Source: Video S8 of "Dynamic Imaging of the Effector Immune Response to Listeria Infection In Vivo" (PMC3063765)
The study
The authors use intravital confocal microscopy of the spleen red pulp in living, anaesthetised mice infected with Listeria monocytogenes, to follow bacteria, innate cells and CD8+ T cells.

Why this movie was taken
To test the effect of injected peptide on T cells outside the infection foci. Naive T cells were transferred one day before infection and imaged on day 5. The movie joins series from separate mice. First: L9.6-EGFP CD8+ T cells (green; receptor specific for Listeria p60 217-225), Lm-RFP infection; red is labelled propidium iodide, which stains nucleic acids accessible in dead cells. Later: OT-1-dsRed CD8+ T cells (red; OVA 257-264 is their specific peptide), Lm-OVA infection. Peptide (p60 or OVA) is injected intravenously during imaging, with Alexa-647 10 kDa dextran (blue) marking its arrival. Each series seems to have its own clock (first frame 0, last frame 44 min); frames were typically 30 s apart. Scale bars 70 µm (first series) and 50 µm (last). Whether OT-1 cells given p60 are also shown is unsure.

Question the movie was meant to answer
How do the T cells move before and after peptide injection, and does it depend on which peptide is given?

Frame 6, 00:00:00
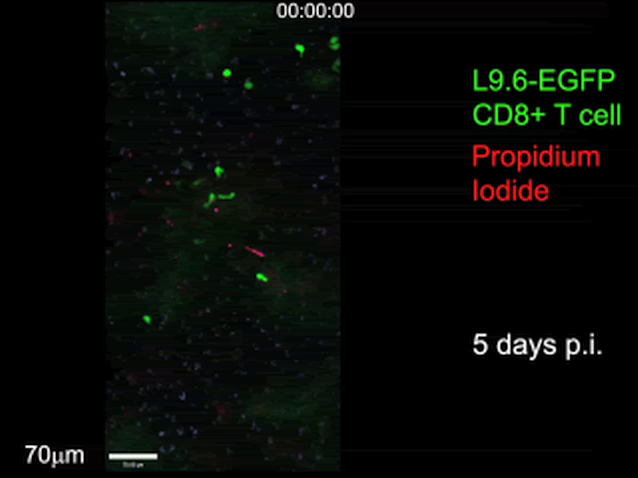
The spleen's red pulp, a meshwork of blood-filled sinuses and macrophage-rich cords, is hosting L9.6 CD8+ T cells five days into *Listeria* infection. Transferred as naive cells, they have probably become effectors by now. From other work, such cells migrate until their receptor meets its peptide on MHC class I; strong recognition raises calcium, firms up integrin adhesion and stops the cell. Away from infection foci antigen should be scarcer, though not necessarily absent: in infected liver, p60 slowed and arrested L9.6 cells more than 400 µm from foci (PMC5958313). Injected p60 217-225 can load onto MHC on many host cells at once, so it tests whether antigen alone is enough to halt them, and a different peptide tests specificity.

At this starting point the EGFP-labelled T cells are sparse, about ten bright ones, mostly separate and with no dense cluster, as expected outside a focus. Some are compact and rounded, while two neighbours near the middle of the tissue are drawn out, a shape typical of crawling T cells, although one frame cannot show movement. Propidium iodide marks only scattered specks and one thin streak, so there is little sign of widespread death, and some specks could even be RFP bacteria, which fluoresce in a similar range. The dextran tracer does not fill any vessel, so peptide has probably not arrived. The faint puncta throughout are perhaps autofluorescent material in phagocytes.

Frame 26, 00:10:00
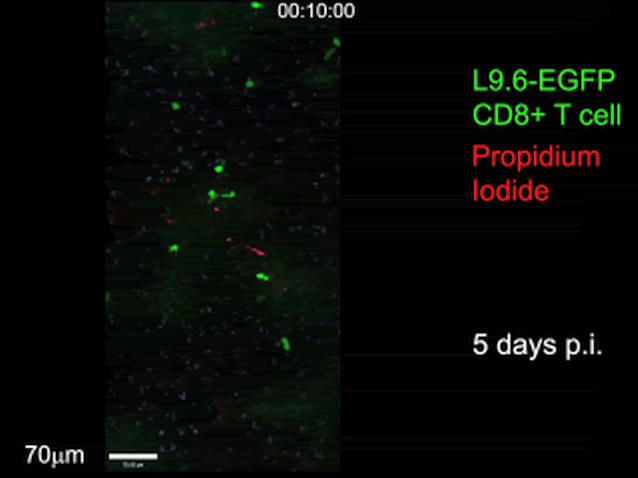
Before any sign of peptide arrival, the L9.6 T cells split into movers and cells held in place. One cell crosses the lower tissue toward the field edge, covering roughly 65 µm in 10 minutes (about 6-7 µm/min), and another near the top covers about 40 µm in its first five minutes. Others brighten into view, including one that travels about 35 µm and then slows. A rounded cell near the top reshapes, moves some 25 µm and dims almost to nothing, probably by sinking out of the imaged depth. The propidium iodide streak stays put, so these are real migrations, not tissue drift.

At least five T cells barely move. Despite their crawler-like shape, the drawn-out pair is among them: the two bend, contract and re-extend while staying anchored. They may be held by integrin adhesion, residual antigen or tight cords; the frames cannot say which. The dextran tracer still fills no vessel, so this mixture is the baseline any peptide-induced arrest must be judged against.

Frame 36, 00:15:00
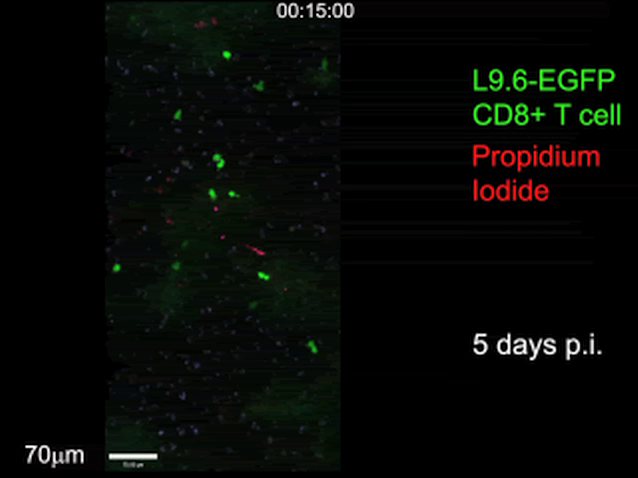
The L9.6 T cells are still mixing patrol with local holding, so the pre-peptide baseline persists: no dextran filling is visible and no general arrest has set in. A recently arrived cell low in the tissue advances steadily by about 40 µm in five minutes. The earlier lower-tissue mover skims the opposite field edge, brightens and turns back inward over a similar distance. At roughly 8-9 µm/min, both fit amoeboid crawling rather than being swept along by blood flow.

Holding is reversible: a cell fixed near the top for about ten minutes starts to crawl, gaining about 10 µm, while the neighbour that had dimmed brightens again in place, supporting a change of depth. The anchored pair pulls in the thin process between its two cells by 12:30, yet both bodies hold position, so the cytoskeleton stays active without net travel. Just above, a second T cell brightens beside a nearly stationary one and they remain in close contact; they may share an adhesive site or antigen-bearing host cell, or simply overlap in depth. The two-lobed cell by the fixed propidium iodide streak also stays put. Another cell fades for about a minute, and one reappears within about 12 µm; it is probably the same cell passing out of focus rather than dying, since no propidium iodide signal replaces it.

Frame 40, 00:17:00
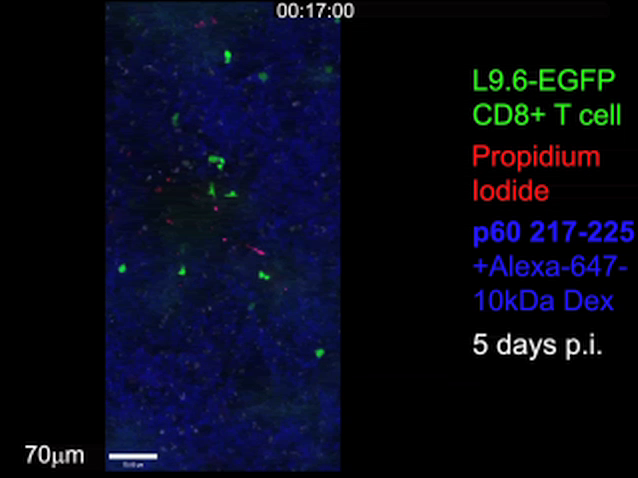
The injected p60 peptide is now reaching the red pulp, and most moving L9.6 T cells are beginning to stop. Its co-injected dextran becomes clear at 16:00, strongest in the lower tissue, and spreads through most of the field within a minute. Such rapid, diffuse filling fits the red pulp's open circulation, where blood percolates through the cords. A patch around the central T cells stays darker, perhaps because it is less perfused.

The lower mover gains about 13 µm by 16:00, then almost stops and becomes compact; the cell near the opposite edge stalls at the same moment. A brightening neighbour of that cell still gains about 8 µm in the last minute, so its stop is not yet clear. This timing fits peptide loading onto surface MHC and triggering receptor stop signals, but one minute is too short to separate arrest from a normal pause. Near the top, the cell that had recently begun to crawl slows from about 10 to 4 µm per minute. The central cells remain anchored while changing shape, so their actin stays active. Propidium iodide signal does not visibly increase, giving no sign of immediate killing.

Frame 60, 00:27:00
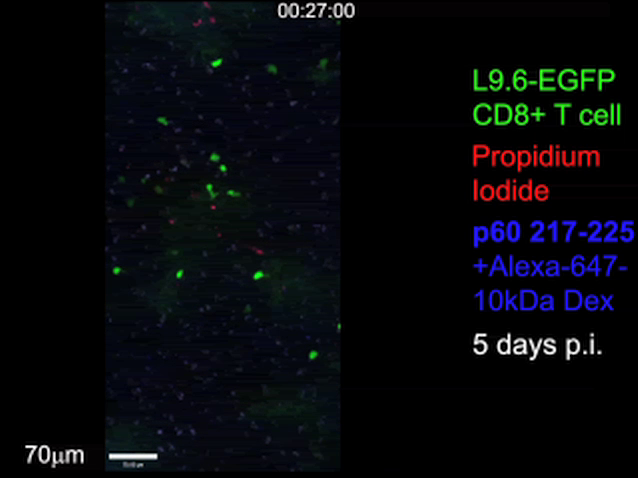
Most L9.6 T cells now hold a sustained arrest, making the slowdown at peptide arrival look like a real stop rather than a pause. The lower mover and the cell near the opposite edge each shift by only about 10 µm or less in 10 minutes, 2-3 µm of it tissue drift; the lower mover alone covered about 40 µm in five minutes before injection. Arrest is neither total nor simultaneous. The cell near the top that was crawling as peptide arrived continues for another 24 µm until about 22:00 (roughly 5 µm/min) and only then halts, and two other upper cells creep 15-20 µm over the ten minutes.

The dextran falls to half its peak by about 21:30 and to under a fifth by 27:00, probably through renal filtration and dilution, yet the cells stay put. This fits peptide retained on MHC, or lasting receptor-triggered adhesion. In infected cells, p60 217-225 complexes last with a half-life of about 300 minutes (PMC3299774).

The two-lobed cell by the propidium iodide streak draws into one compact body, and the two touching cells above the anchored pair draw apart. The pair itself keeps its irregular outlines, so holding does not require rounding up. Propidium iodide staining does not rise, so death does not explain the stop. Peptide specificity remains untested.

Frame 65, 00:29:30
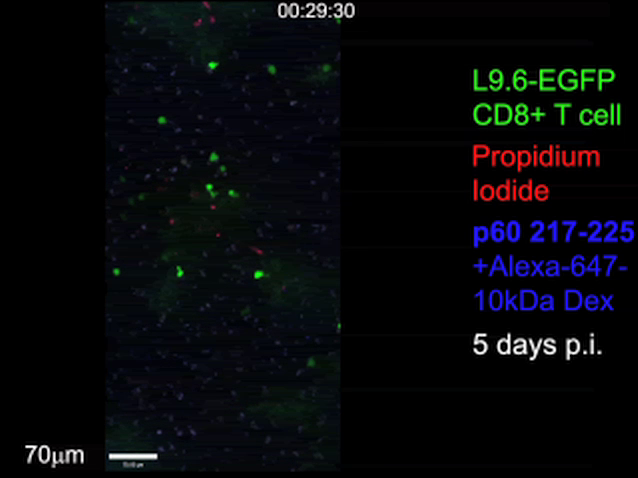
The L9.6 T cells remain arrested about 13 minutes after the peptide arrived, with its tracer now at roughly an eighth of its peak. Most bright cells shift by under 3 µm in 2.5 minutes, while crawling at the pre-injection rate would have carried them about 20 µm. A stop that outlasts most of the bolus still fits p60 held on MHC and continued receptor signalling, though neither is visible here.

The hold still allows some activity. One cell in the middle row pushes out a small protrusion without leaving its site, and a central cell keeps a thin forked process. These cells are probably anchored with active actin, perhaps probing a host cell. The lowest bright cell is the exception: it elongates, shifts by about 12 µm and dims, probably creeping out of the focal plane. It gains no propidium iodide signal, and staining elsewhere stays essentially unchanged, so there is no sign of a wave of death.

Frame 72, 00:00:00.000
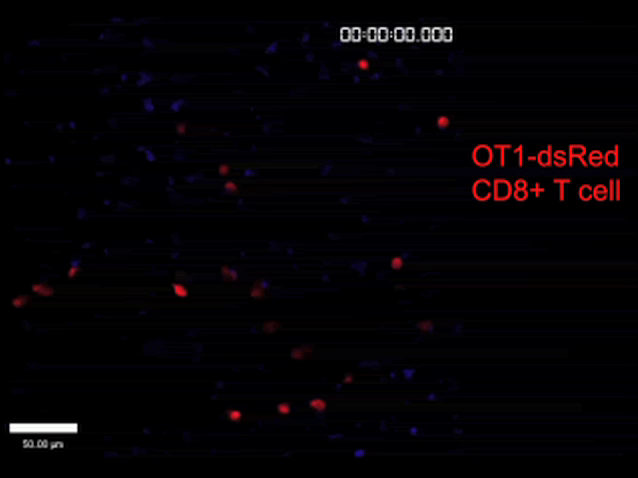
A different mouse now hosts OT-1 T cells, whose receptor recognises OVA 257-264 on H-2Kb, so peptide specificity can be tested. p60 serves as the control and OVA as the specific peptide. If p60 arrival leaves OT-1 cells crawling and OVA stops them, then the L9.6 arrest was probably driven by the receptor, not by injection, flow or dextran. p60 217-225 is presented by H-2Kd (PMC5958313). Related recordings from this study used CB6/F1 hosts, a cross that carries both the b and d alleles, so p60 could probably load here too. This mouse's strain is not shown, however, and without H-2Kd the control would test the injection more than the wrong peptide.

At time zero, about twenty dsRed-labelled T cells lie scattered without a dense cluster, consistent with tissue outside a focus. Several are rounded and others elongated, but shape alone does not reveal migration. The far-red specks are probably autofluorescent or tracer-laden phagocytes; no diffuse dextran filling signals a bolus yet. Propidium iodide is not listed here, so death is no longer reported.

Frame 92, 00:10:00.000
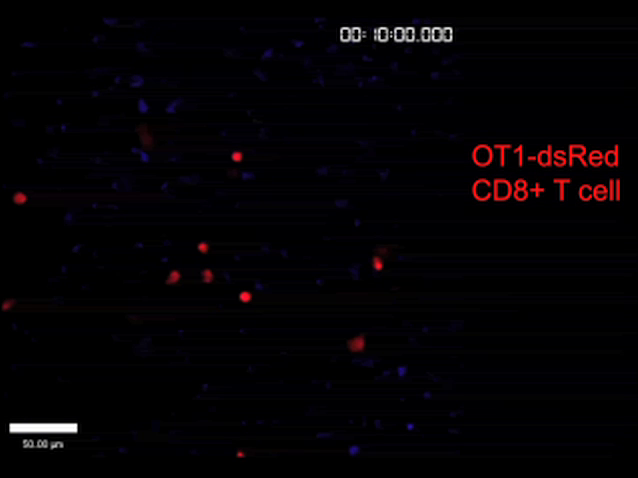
Before any peptide reaches this spleen, the OT-1 T cells patrol actively, giving the control a motile baseline: the dextran tracer has not filled the red pulp. One cell near the upper edge of the labelled area covers about 50 µm in five minutes (roughly 10 µm/min), a speed that fits amoeboid crawling. The three bright cells in the lower tissue leave view by 3:30, while others gather at the opposite margin. Such turnover probably reflects crawling in and out of the imaged volume. Bright cells that appear suddenly later cannot be linked confidently between frames; some may arrive with blood.

Patrol is again mixed with holding. One cell at the tissue margin and another on the opposite side stay within roughly 10-15 µm, and a loose central trio creeps slowly while changing shape. The far-red bodies keep their arrangement. They swing by about 10 µm around 2:00 and return by 5:00, ending only about 5 µm from where they began, so they are probably resident phagocytes and tissue movement cannot explain the long tracks.

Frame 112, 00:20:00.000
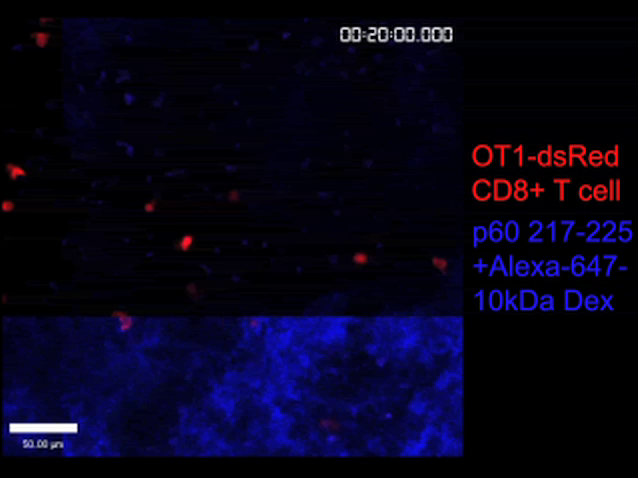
The control p60 bolus has just reached the OT-1 mouse's red pulp, meeting T cells still patrolling at full speed. The co-injected dextran is first visible at 20:00, bright and mottled in the lower tissue as plasma spreads through the cords and sinuses. Its straight upper border is probably a scanning or tile-stitching boundary caught as the bolus arrived, not an anatomical barrier.

Up to 18:30 the OT-1 cells keep their motile baseline. One low in the tissue crawls along a bent path of nearly 50 µm in five minutes, and another near the opposite margin covers a similar distance. The loose central trio disperses or fades by 13:30, and newly visible cells crawl through the same area, so that stay was temporary. One cell away from them holds within about 15 µm throughout.

In the last 90 seconds, resident far-red bodies and slow T cells shift together by about 10 µm, so the tissue itself has moved. OT-1 cells' response to p60 cannot yet be judged.

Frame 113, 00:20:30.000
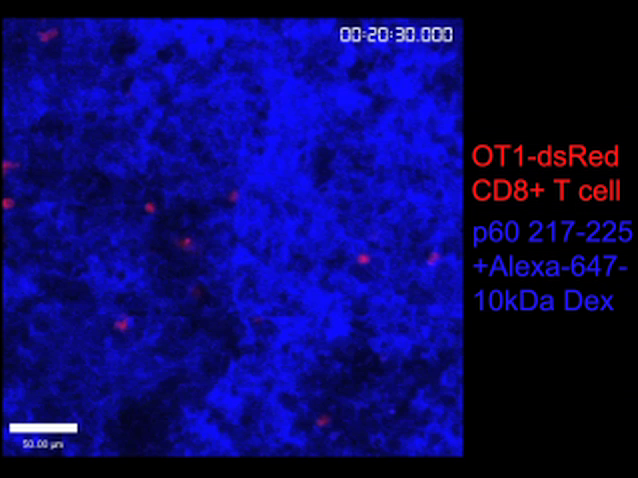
The p60 bolus has now perfused nearly the whole field of red pulp, so the OT-1 T cells share plasma with the control peptide, and several still shift at crawling speed. Within 30 seconds the dextran extends above the earlier straight border, which supports that edge being a scanning boundary caught at arrival. The tracer outlines many cell-sized dark gaps, probably blood cells and cord cells that exclude it, while larger dark patches, including one around the central T cells, may be less perfused or more densely packed.

Three cells, one near the upper margin and two at opposite edges, each shift by about 5-7 µm, equivalent to roughly 10-14 µm/min, and some change shape. Cells low in the tissue shift only about 3-4 µm, and several central cells barely move, so tissue drift cannot explain the larger steps. This mixture resembles the baseline, with no immediate general arrest, but 30 seconds is too short to exclude a delayed stop.

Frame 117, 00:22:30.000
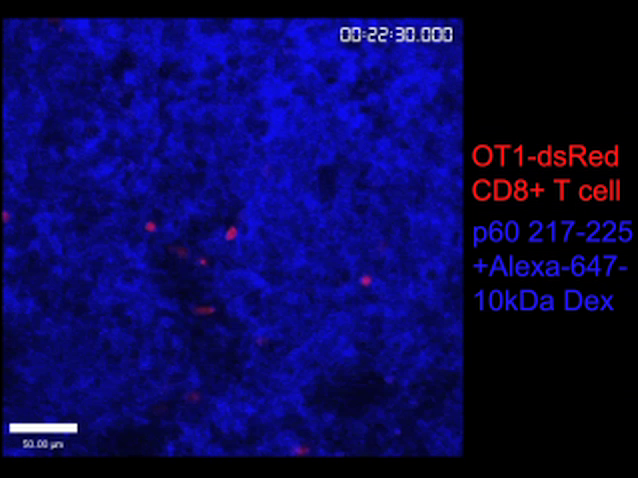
OT-1 T cells keep crawling about 2.5 minutes after p60 arrived, whereas the two main L9.6 movers had stalled within about a minute of meeting it. The tissue drifts roughly 13 µm over these two minutes, judged by a persistent tracer-excluding gap. After allowing for that, the lowest cell advances about 20 µm and reaches the field edge; it had been crawling through this tissue since before the injection. The uppermost cell leaves in the opposite direction, against the drift. Another, near the centre, gains about 15 µm as it draws out a trailing tail and then contracts, a typical amoeboid cycle.

Other cells hold place. Two rounded cells move little more than the tissue, and one central cell elongates without clear net travel. Several fade or appear, probably by changing depth. This mixture matches the baseline, so p60 triggers no general stop so far, nor do injection and dextran themselves.

The tracer is already dimming, probably through mixing and early clearance, but the dark central patch persists, suggesting truly less perfused tissue.

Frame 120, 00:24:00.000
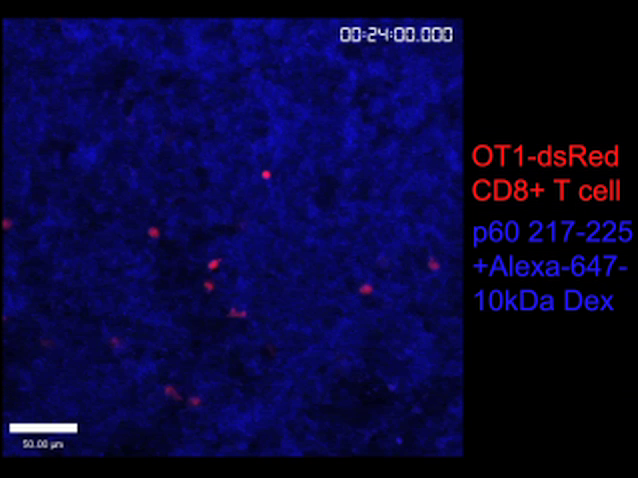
Four minutes after p60 arrived, the OT-1 T cells are still crawling at full speed, which strengthens the case that neither the injection nor the control peptide arrests them. One central cell travels about 24 µm in 90 seconds, at right angles to the tissue drift, shifting from a trailing process to a two-pronged form. A second central cell covers about 20 µm after allowing for roughly 5-6 µm of drift, and ends with a thin tail behind its body. Both advance in every frame, at around 14-16 µm/min, as expected of amoeboid cells whose receptors deliver no stop signal.

Two rounded cells move only with the tissue, as some did before injection. Another rounded cell brightens abruptly in the upper tissue and then stays nearly fixed; it may have risen into focus or lodged from the blood.

The dextran keeps dimming as the bolus clears. Peptide retained on MHC cannot be seen, so this tracer decline does not show when p60 exposure ends.

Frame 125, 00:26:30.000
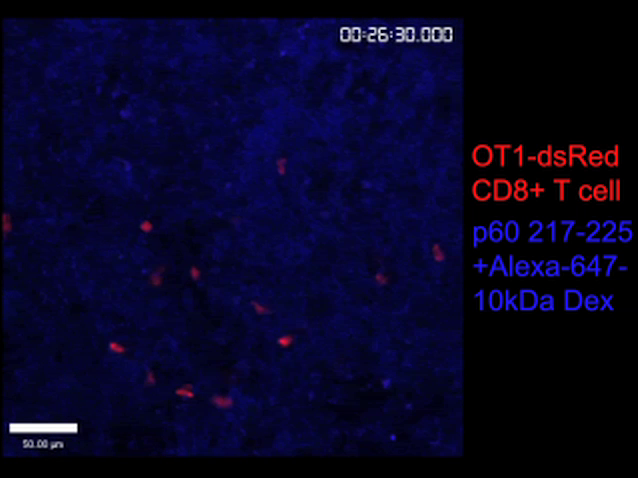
OT-1 T cells are still patrolling 6.5 minutes after p60 arrived, so a delayed stop now looks less likely. The main L9.6 movers had stalled within about a minute of their peptide's arrival, and even the slowest to stop had halted by about this stage. One central cell crawls about 34 µm in 2.5 minutes after allowing for roughly 5 µm of tissue drift, passing through compact and stretched shapes and turning near the end. Its two-pronged neighbour and a low cell each gain about 20 µm against the drift, as expected if no receptor stop signal is acting.

Holding is also reversible: a compact cell on the opposite side from the central mover elongates, then advances about 15 µm. Another rounded cell still moves little more than the tissue. The recently appeared upper cell fades within a minute, probably by leaving the focal plane; a two-lobed cell brightens nearby later, but they cannot be linked confidently.

The dextran has fallen to about a third of its peak, consistent with bolus clearance, as in the L9.6 mouse, where arrest outlasted most of the tracer.

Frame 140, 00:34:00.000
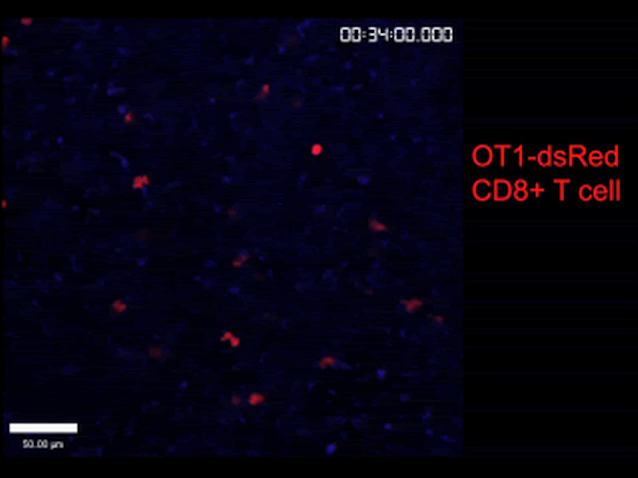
Fourteen minutes after p60 arrived, the OT-1 T cells are still patrolling. That matches the time at which the L9.6 cells remained arrested, so a delayed stop to the control peptide is now unlikely. About half the tracked cells move more than 10 µm in two minutes relative to their neighbours, against about a fifth before injection, so motility has if anything risen. One central cell follows a bent path of about 70 µm in 7.5 minutes (roughly 9 µm/min), slowly for the first 2.5 minutes and then faster. A cell entering at the margin covers about 35 µm in 2.5 minutes. Resident far-red bodies shift only about 5 µm or less overall, so drift cannot explain these tracks.

Holding stays reversible: a cell nearly fixed near the field edge until 30:30 then creeps out of view. A neighbour of the central mover holds within about 10 µm until at least 32:30. A bright round cell appears at 31:30 and barely moves, perhaps lodged from blood.

The diffuse dextran has fallen to about an eighth of its peak, leaving scattered far-red bodies, probably phagocytes. With the cells motile and little tracer left, this spleen is well placed to test OVA.

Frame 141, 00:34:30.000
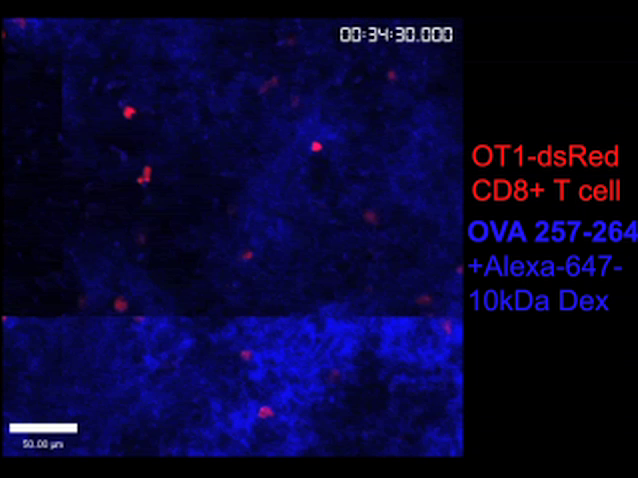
The OVA bolus is just reaching the same red pulp where the OT-1 T cells crawled through p60, so these cells now meet their own peptide with the same mouse as control. The co-injected dextran goes from essentially absent to bright and mottled in the lower tissue within 30 seconds, and fainter elsewhere, as plasma spreads through sinuses and cords. The straight border recurs where it did with p60, again probably a scanning or image-processing boundary.

No arrest can be read yet. Several T cells in the lower tissue shift together by about 9-16 µm in one direction, while most above move only a few micrometres, many the opposite way. This is probably tissue motion during the scan, not crawling. Shape changes are mixed: a two-lobed low cell becomes compact, whereas a cell in the dimmer tissue stretches and forks, so its actin remains active. The bright round cell stays put, but it was already held before OVA, so it is not evidence of a stop.

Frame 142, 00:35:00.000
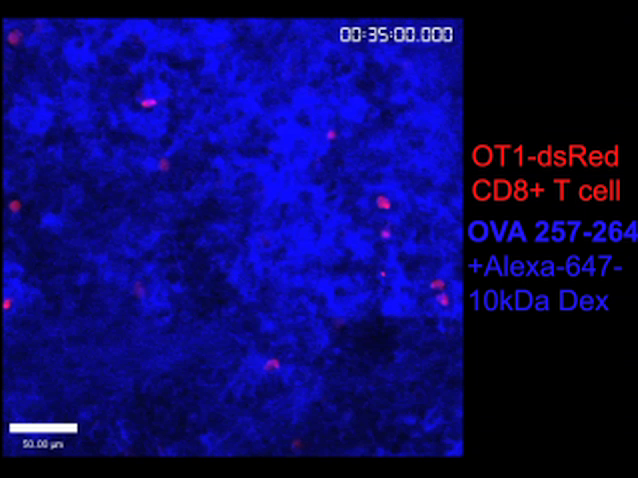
The OVA bolus now bathes nearly the whole red pulp, so almost all OT-1 T cells share plasma with their own peptide, and the first hint of a stop may be emerging. The dextran floods the upper tissue within 30 seconds. The lower tissue keeps about the same overall brightness but changes its pattern, so blood has already filled it and a different slice of cords has probably moved into view.

At least six T cells above the former border shift together by about 13-16 µm, and two candidate matches in the lower tissue by about 35 µm, so the spleen itself has moved. With that shared shift removed, the upper cells differ by only about 1-4 µm, whereas fast baseline crawlers would cover 5-8 µm. This fits early receptor-triggered slowing, but 30 seconds cannot exclude ordinary pauses.

The forked cell draws into a compact body while another near the upper margin stretches, so polarity loss is not general. Newly visible cells probably entered the imaged depth as the tissue moved.

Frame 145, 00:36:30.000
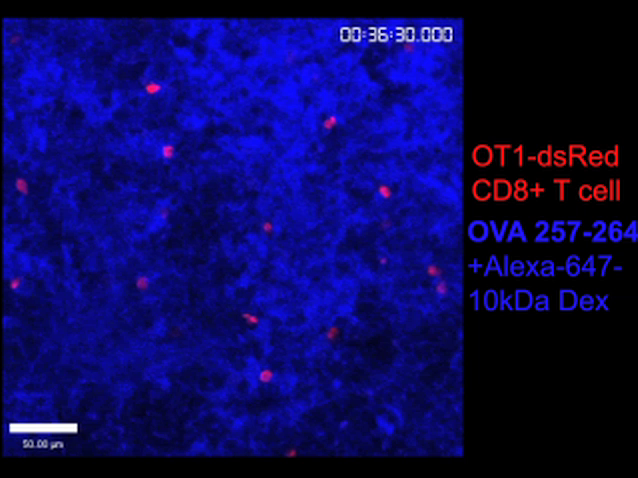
OT-1 T cells are now broadly stalled two minutes after OVA arrived, so the hint of a stop is becoming convincing. The spleen is still moving: the upper tissue jumps by about 20 µm between 35:00 and 35:30, and from 35:30 to 36:30 about fourteen cells, in upper and lower tissue alike, shift together by 8-13 µm. After allowing for this, most move only about 1-3 µm, where baseline crawlers would cover roughly 10 µm in that minute. Two minutes or so after p60, some cells in this mouse were still crawling. The stall therefore probably reflects receptor recognition of OVA on MHC, with calcium and adhesion signals that are not visible here.

Stopped cells still change shape. A crescent-shaped low cell rounds up, while a compact upper cell becomes two-lobed. A small cell beneath the centre stretches and gains perhaps 5 µm on its neighbours, so arrest may not be total. Other cells brighten or fade, probably through depth changes.

The tracer dims while the dark central patch persists, as after p60. Longer observation must show whether the stop lasts.

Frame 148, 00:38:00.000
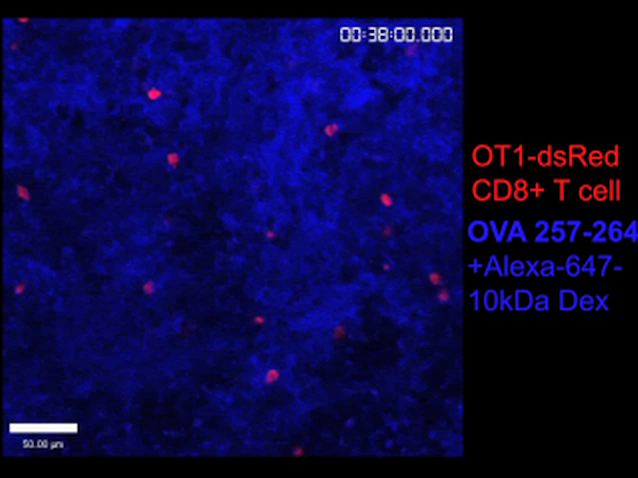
OT-1 T cells stay arrested 3.5 minutes after OVA arrived, so the stall is lasting beyond a brief pause. About 14 cells can be followed throughout. Each shifts only about 4-7 µm in 90 seconds, and cells in the upper tissue move together in one direction while those in the lower tissue move together in another, as expected of tissue that is drifting and slightly deforming. Relative to near neighbours, most move only about 1-3 µm. At the same stage after p60, one cell in this mouse crawled 24 µm in 90 seconds.

The stretched cell beneath the centre, the possible exception earlier, pulls in its process and then keeps pace with its neighbours. The two-lobed upper cell keeps reshaping in place, so its actin is still active. Almost no cells enter or leave, unlike the turnover at baseline; one appears at the upper edge, probably brought in by tissue motion. This fits adhesion triggered by peptide recognition. The dextran continues to dim, so whether arrest outlasts it is the next test.

